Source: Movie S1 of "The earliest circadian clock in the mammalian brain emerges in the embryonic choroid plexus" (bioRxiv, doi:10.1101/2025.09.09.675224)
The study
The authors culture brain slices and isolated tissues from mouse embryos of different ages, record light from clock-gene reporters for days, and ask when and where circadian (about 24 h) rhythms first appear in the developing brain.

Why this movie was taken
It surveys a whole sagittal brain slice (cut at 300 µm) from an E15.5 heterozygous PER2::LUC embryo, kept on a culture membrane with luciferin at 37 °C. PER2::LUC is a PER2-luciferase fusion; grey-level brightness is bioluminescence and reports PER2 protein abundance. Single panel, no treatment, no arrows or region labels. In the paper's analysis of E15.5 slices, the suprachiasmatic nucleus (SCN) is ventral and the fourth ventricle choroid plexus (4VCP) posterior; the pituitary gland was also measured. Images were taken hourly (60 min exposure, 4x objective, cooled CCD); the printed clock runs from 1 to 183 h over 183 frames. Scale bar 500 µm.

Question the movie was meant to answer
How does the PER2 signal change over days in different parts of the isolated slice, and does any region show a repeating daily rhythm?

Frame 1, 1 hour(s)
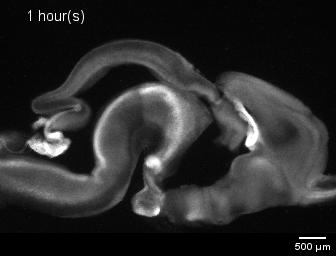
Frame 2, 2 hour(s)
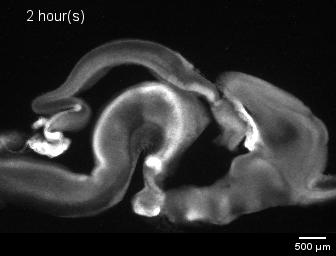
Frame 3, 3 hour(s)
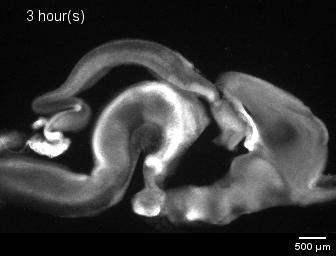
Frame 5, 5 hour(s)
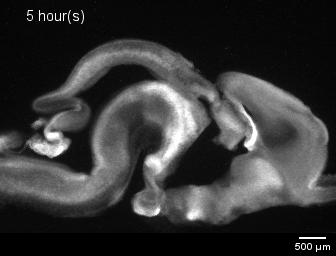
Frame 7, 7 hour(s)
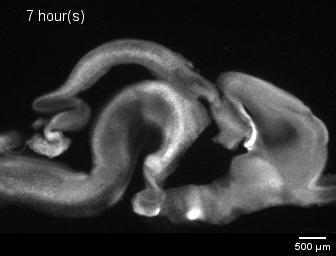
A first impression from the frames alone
PER2 peak seems to travel along the forebrain choroid plexus strip, and the order repeats on the next day. Seen: the lower end is brightest at 1-7 h while the upper part thins. The upper part then takes over at 12-21 h. By 32-38 h the remaining signal sits lower down. At 47-53 h the upper strip regains signal, and at 58-63 h a small focus at the lower tip is the brightest part. The upper-first, lower-later order therefore occurs twice, about a day apart, so a single sheet movement is a less complete explanation. Inference: the epithelium may hold a graded phase, a slow PER2 wave passed between coupled cells, or two plexus subdomains (third versus lateral ventricle) with offset clocks. The notes describe fading and thinning but not a repeated spatial order.

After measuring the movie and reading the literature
Daily clock peak sweeps down forebrain choroid plexus
In the one embryonic mouse brain slice filmed, the daily clock-protein peak reaches the upper end of a strip of forebrain choroid plexus (the tissue that makes brain fluid) about 7-9 hours before the lower end, in the same order on both days that could be measured; the cause was not tested.

This rests on one strip in one slice, followed for two usable cycles. Replication, cell-to-cell coupling and regional identity could not be tested with these movies.

The choroid plexus is the epithelium that makes cerebrospinal fluid. The source paper concerns the hindbrain plexus (4VCP), but its E15.5 slice also holds a bright, unmarked forebrain strip. The paper's own stain shows it to be TTR-positive, weaker at its lowest tip.

The first reader's order is real. PER2 peaks move from about 20 h at the upper end to 30 h at the lower tip, and from 49 to 57 h a day later. Fitted over both cycles, the lower end lags by 7.7 h (7.0-8.3); cycle 1 alone gives 6.8 h and cycle 2 gives 9.1 h. The bright lower end at 1-7 h is its previous peak, with saturated pixels.

Ordinary artefacts do not produce this. When the strip's real fading and drift were combined with one common rhythm, the same analysis returned -1.1 h, the wrong direction; a planted 8 h gradient came back as 6.3 h. The tip's swing is two to three times that of adjacent neural tissue. In the same slice, 22 of 22 bright 4VCP boxes fall within 3.8 h, so a slice-wide medium effect is unlikely, though the 4VCP has a mild gradient of its own.

The pattern is not a clean wave. Cycle 1 is not strictly monotonic, one read-out lacks raw peaks in two lower segments, and wide boxes show only 4-5 h of lag. Phase is flat in the middle, then steepens, with an amplitude dip. Yet a sharp two-domain model fails, because the upper half alone lags by 3.6 h. A progressive but uneven gradient fits best. Its cause is untested: regional cell properties, coupling, or a phase reset at the cut lower edge all remain open.

The paper does not report this order. Figs 1, 2, 3, S4 and S6 show period, power, amplitude, synchrony and whole-explant timing, not phase along the forebrain plexus. The same laboratory described centre-first phases in isolated 4VCP in 2018 and attributed them to gap junctions. The kind of phenomenon is therefore known; the embryonic forebrain site and end-to-end order are what is new.

The authors report five E15.5 slices and have recorded LVCP explants. Phase maps of those, with regional markers and a gap-junction blocker, would decide between gradient, domains and injury.

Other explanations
1. Two plexus domains (lateral versus third ventricle) with offset clocks. For: the late step and amplitude dip. Against: a sharp two-domain surrogate leaves the upper six segments flat, while the real upper half lags by 3.6 h (3.4-3.9). A broad transition or a domain on top of a gradient remains possible. About 25%.

2. Sheet movement, thinning or fading. For: about 5 px drift and thinning in the first 40 h. Against: surrogate with these gives -1.1 h; wide boxes keep the order. The surrogate carries only changes slower than about a day, so faster local folding is not excluded. About 5%.

3. Tip light from neural tissue. For: weaker TTR at the tip and a similar late phase in the rims (low R2). Against: two to three times the absolute swing; segments above the tip already lag. About 10% for the tip; it cannot explain the upper half.

4. Slicing injury or a free edge sets the late phase. For: large culture transient; the lower end borders a cavity. Against: nothing decisive; untested. As a cause of the offset, about 35%, compatible with any pattern above.

5. Different periods pulling segments apart. For: fitted period 27.5-30 h above and 24.5-26 h at the bottom. Against: this would shrink the lag, but it holds or grows (6.8 to 9.1 h). About 10%.

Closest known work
Nearest: PMC5852131 (opened; Myung 2018). Same: ordered phase across choroid plexus, significant for 3-4 days in culture, attributed to gap-junction coupling, with spatial gradients of cell properties named as an alternative; rhythms also in LV and 3V plexus. Different: its phase pattern is in isolated 4VCP with Bmal1-ELuc and is centre-first. Left as new: the forebrain site, embryonic age and end-to-end order, in one strip.

PMC12185859 (opened): 4V clock more robust than LV; whole-explant recordings, no within-tissue phase in the passages read.

PMC11131265 (opened): positional heatmaps of rhythmic ROIs, fourth ventricle only by its own statement.

PMC12724711, PMC2844431 (abstracts only): fetal clocks, not plexus phase order.

Seven searches returned no phase gradient in lateral or third ventricle plexus; open literature only.

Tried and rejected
Unregistered ridge tracking mixed movement with signal; repeated after registration. A check failed on a software argument. A sharp two-domain model, which I first rated as likely as a gradient, was simulated and does not fit the upper half. My first statement that the 4VCP peaks within 2 h came from one row of boxes; the full grid gives 3.8 h with a mild gradient. The automatic 4VCP plane fit in a check (12.6 h) is rejected because its box included hindbrain. The S2 4VCP fit (plane R2 0.29) is uninformative. The SCN and 4VCP points in a check missed their targets and are not used. The broad forebrain signal in S2 cannot be assigned to plexus. No wave speed is claimed.

